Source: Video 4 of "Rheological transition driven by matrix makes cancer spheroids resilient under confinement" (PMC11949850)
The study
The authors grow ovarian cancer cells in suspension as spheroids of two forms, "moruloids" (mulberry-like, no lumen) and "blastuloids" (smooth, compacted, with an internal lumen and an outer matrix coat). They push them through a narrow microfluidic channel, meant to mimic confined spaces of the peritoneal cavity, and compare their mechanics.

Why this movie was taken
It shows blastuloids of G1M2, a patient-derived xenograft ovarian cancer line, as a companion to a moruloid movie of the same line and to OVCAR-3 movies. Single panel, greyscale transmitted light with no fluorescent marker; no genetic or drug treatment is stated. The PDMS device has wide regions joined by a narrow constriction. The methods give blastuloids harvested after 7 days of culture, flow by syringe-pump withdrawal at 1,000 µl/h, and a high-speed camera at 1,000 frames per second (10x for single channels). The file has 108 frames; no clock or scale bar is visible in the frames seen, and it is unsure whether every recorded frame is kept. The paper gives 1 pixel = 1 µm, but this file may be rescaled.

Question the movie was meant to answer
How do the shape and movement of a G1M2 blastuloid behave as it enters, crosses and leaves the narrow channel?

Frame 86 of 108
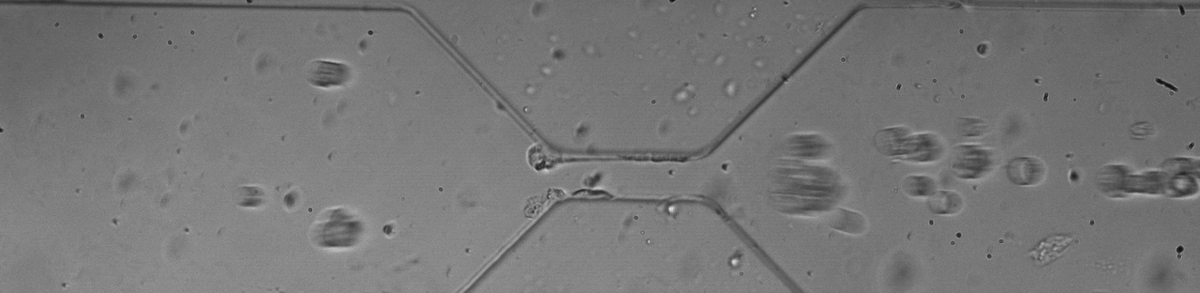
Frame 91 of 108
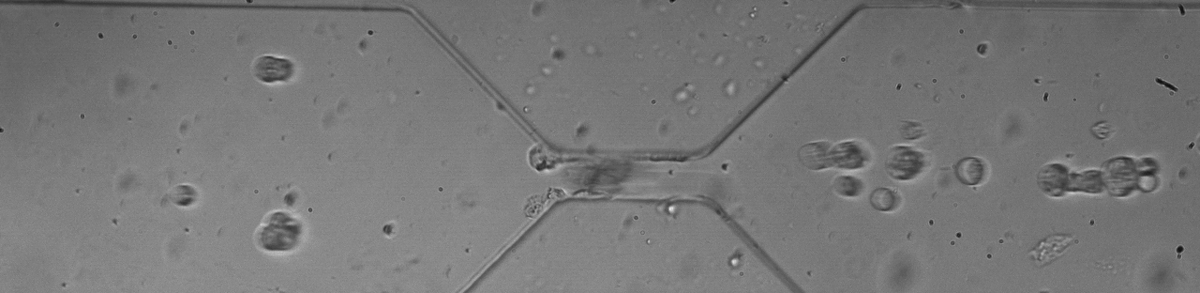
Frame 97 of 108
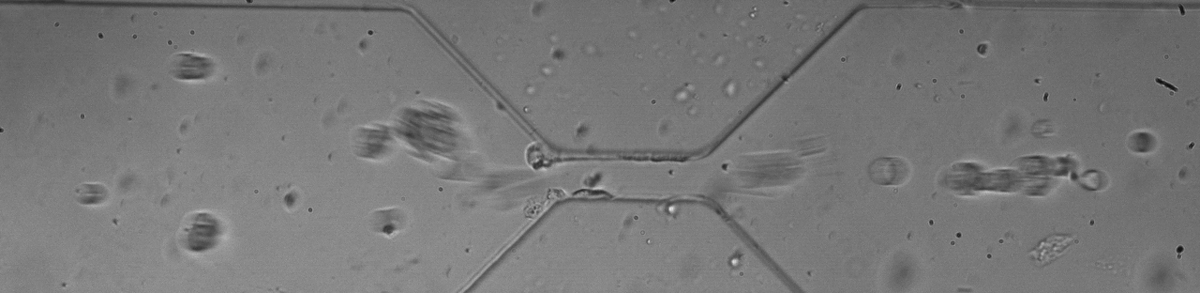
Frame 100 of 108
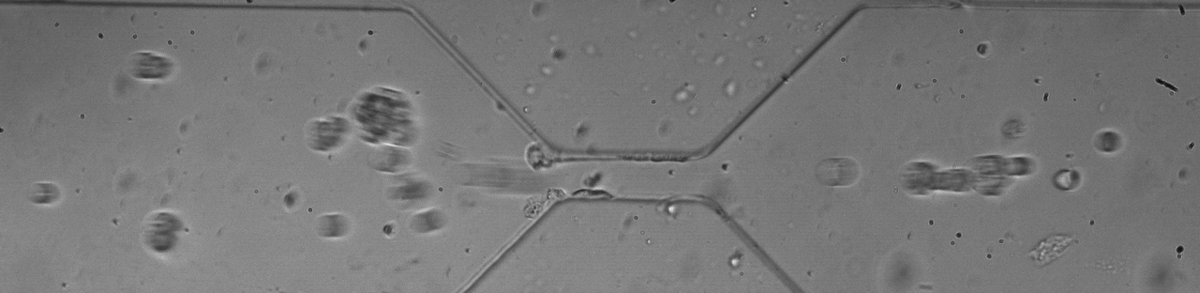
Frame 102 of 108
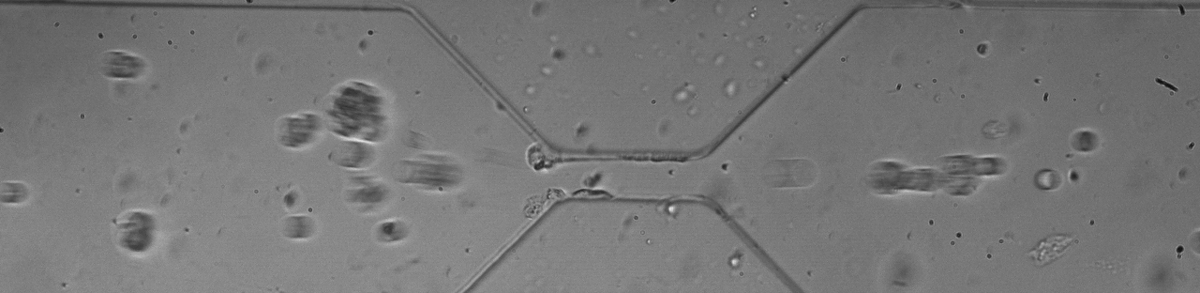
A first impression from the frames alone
One oversized blastuloid transiently throttles flow on both sides of the constriction. Frames: as the body about 1.4 times the gap meets the corners of the mouth, clusters in both chambers slow by nearly half and look sharper; they speed up again as it leaves. A cluster slightly narrower than the gap (frames 97-100) goes with only about a tenth slowing. Established: a syringe pump sets mean withdrawal, but compliant PDMS and tubing can buffer millisecond changes. Inference: the blastuloid is a leaky plug, and the flow it feels during the squeeze is not the nominal pump rate. Driving pressure and transit time then depend on the cluster itself, which matters for any stiffness comparison between spheroid forms.

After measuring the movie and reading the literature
Oversized cell cluster briefly chokes the channel's flow
When the one cluster wider than the gap squeezed through, the clusters being carried along on both sides slowed by about 40% for a few frames and then briefly surged, so the flow pushing a squeezed cluster is not constant.

Pressure and pump motion were not recorded, so why the flow can change cannot be tested here, and one check that could be made went against the simplest account. What can be seen is the flow itself, because clusters away from the gap act as markers.

One cluster, about one and a half times as wide as the gap, crosses in this movie. When it meets the mouth at frame 88, all 12 tracked objects in both chambers slow together; 11 of 12 fall to 0.56-0.67 of their earlier speed and one to 0.85. As it clears, all 12 surge by 14-26% over the speed that follows, though only about 11% over the speed before. The first reader saw the slowing but not the surge. Lamp flicker keeps exact time through the event, so the camera did not. Of 10 earlier transits by narrower bodies, 9 leave no drop beyond that of an empty throat, and one is marginal. The tenth-sized slowing claimed at frames 97-100 cannot be separated from the surge dying away.

Three other movies can be tested and all three agree, but only one is complete. In the patient blastuloid movie the largest joint drops and rises fall at one cluster's entry and exit; a smaller drop at frames 31-32 was not traced. The two moruloid movies start already plugged and show only low flow and a burst on release. In the G1M2 one, on the same chip, flow passes a nearly stationary cluster, so that plug leaks. OVCAR-3 movies have too few markers. The effect is therefore not special to blastuloids.

A plug that raises resistance is well supported. The further step, that a fixed-rate pump line stores the missing volume, is inferred. It predicts payback, yet only 11-15% of the deficit returned in frames 94-97, and flow then stayed below baseline. A large slow store could do this, but that is an afterthought, and a fast local store remains possible for the surge.

The parts of the paper examined do not report it: entry time is plotted against size, and velocity maps cover the spheroids, not the suspension. Transient blockage by soft capsules at a fixed pump rate is published, as a pressure trace. New here is only that bystanders reveal it in this assay. It warns that entry time may mix sealing and line response with stiffness; whether that alters the moruloid-blastuloid comparison was not tested.

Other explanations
1) Camera timing or edited frames: tested with the flicker clock, excluded; under 0.01.
2) Chance pump stepping: no joint drop of similar size in frames 2-86, 26 empty-throat windows reach at most -0.07, and V6 matches entry and exit; about 0.03. Pump motion itself is not recorded.
3) Objects changing depth or streamline: all 12 tracks drop together on both sides; under 0.01.
4) Moving wall debris: debris shifts in frames 92-93, after onset; minor at most.
5) Surge from elastic re-expansion or another fast local store, not the pump line: about 0.2. The small payback leaves this open; the equal surge in both chambers argues against a purely local source.

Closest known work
Nearest opened: PMC5605504 (passages), elastic microcapsules in a constricted capillary at fixed syringe-pump rate, 'transient partial blockage of fluid flow' with a pressure trace. Same: soft oversized body, fixed pump rate, transient blockage. Differs: measures pressure, not flow of bystanders; 700 µm capsules, no cells. Left as new: only that bystander clusters show the flow sag and surge in this spheroid assay.
Abstract only: PMC10673418 (PDMS compliance slows syringe-pump response), PMC7281095 (air compliance), PMC8877651 (cancer-cell transit speed).
From memory, not found by search: Abkarian and colleagues' differential manometer (2006), Khan and Vanapalli's cell squeezer (2013). Leads only.

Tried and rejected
An unconstrained flow fit drifted because time and position are collinear; replaced by per-object ratios and a fit with early flow held constant. Cumulative steps in V6 drifted likewise; detrended three-frame ratios give timing, not absolute depth. A first version of that script failed. Raw window shifts in V6 depend on which objects are in view. Grading depth by breadth failed: 9 of 10 narrower transits show no drop beyond empty-throat noise, and only one body here is clearly oversized. V6 also has a smaller joint drop at frames 31-32 whose cause was not traced. No moruloid-blastuloid comparison: the V3 moruloid is far larger.

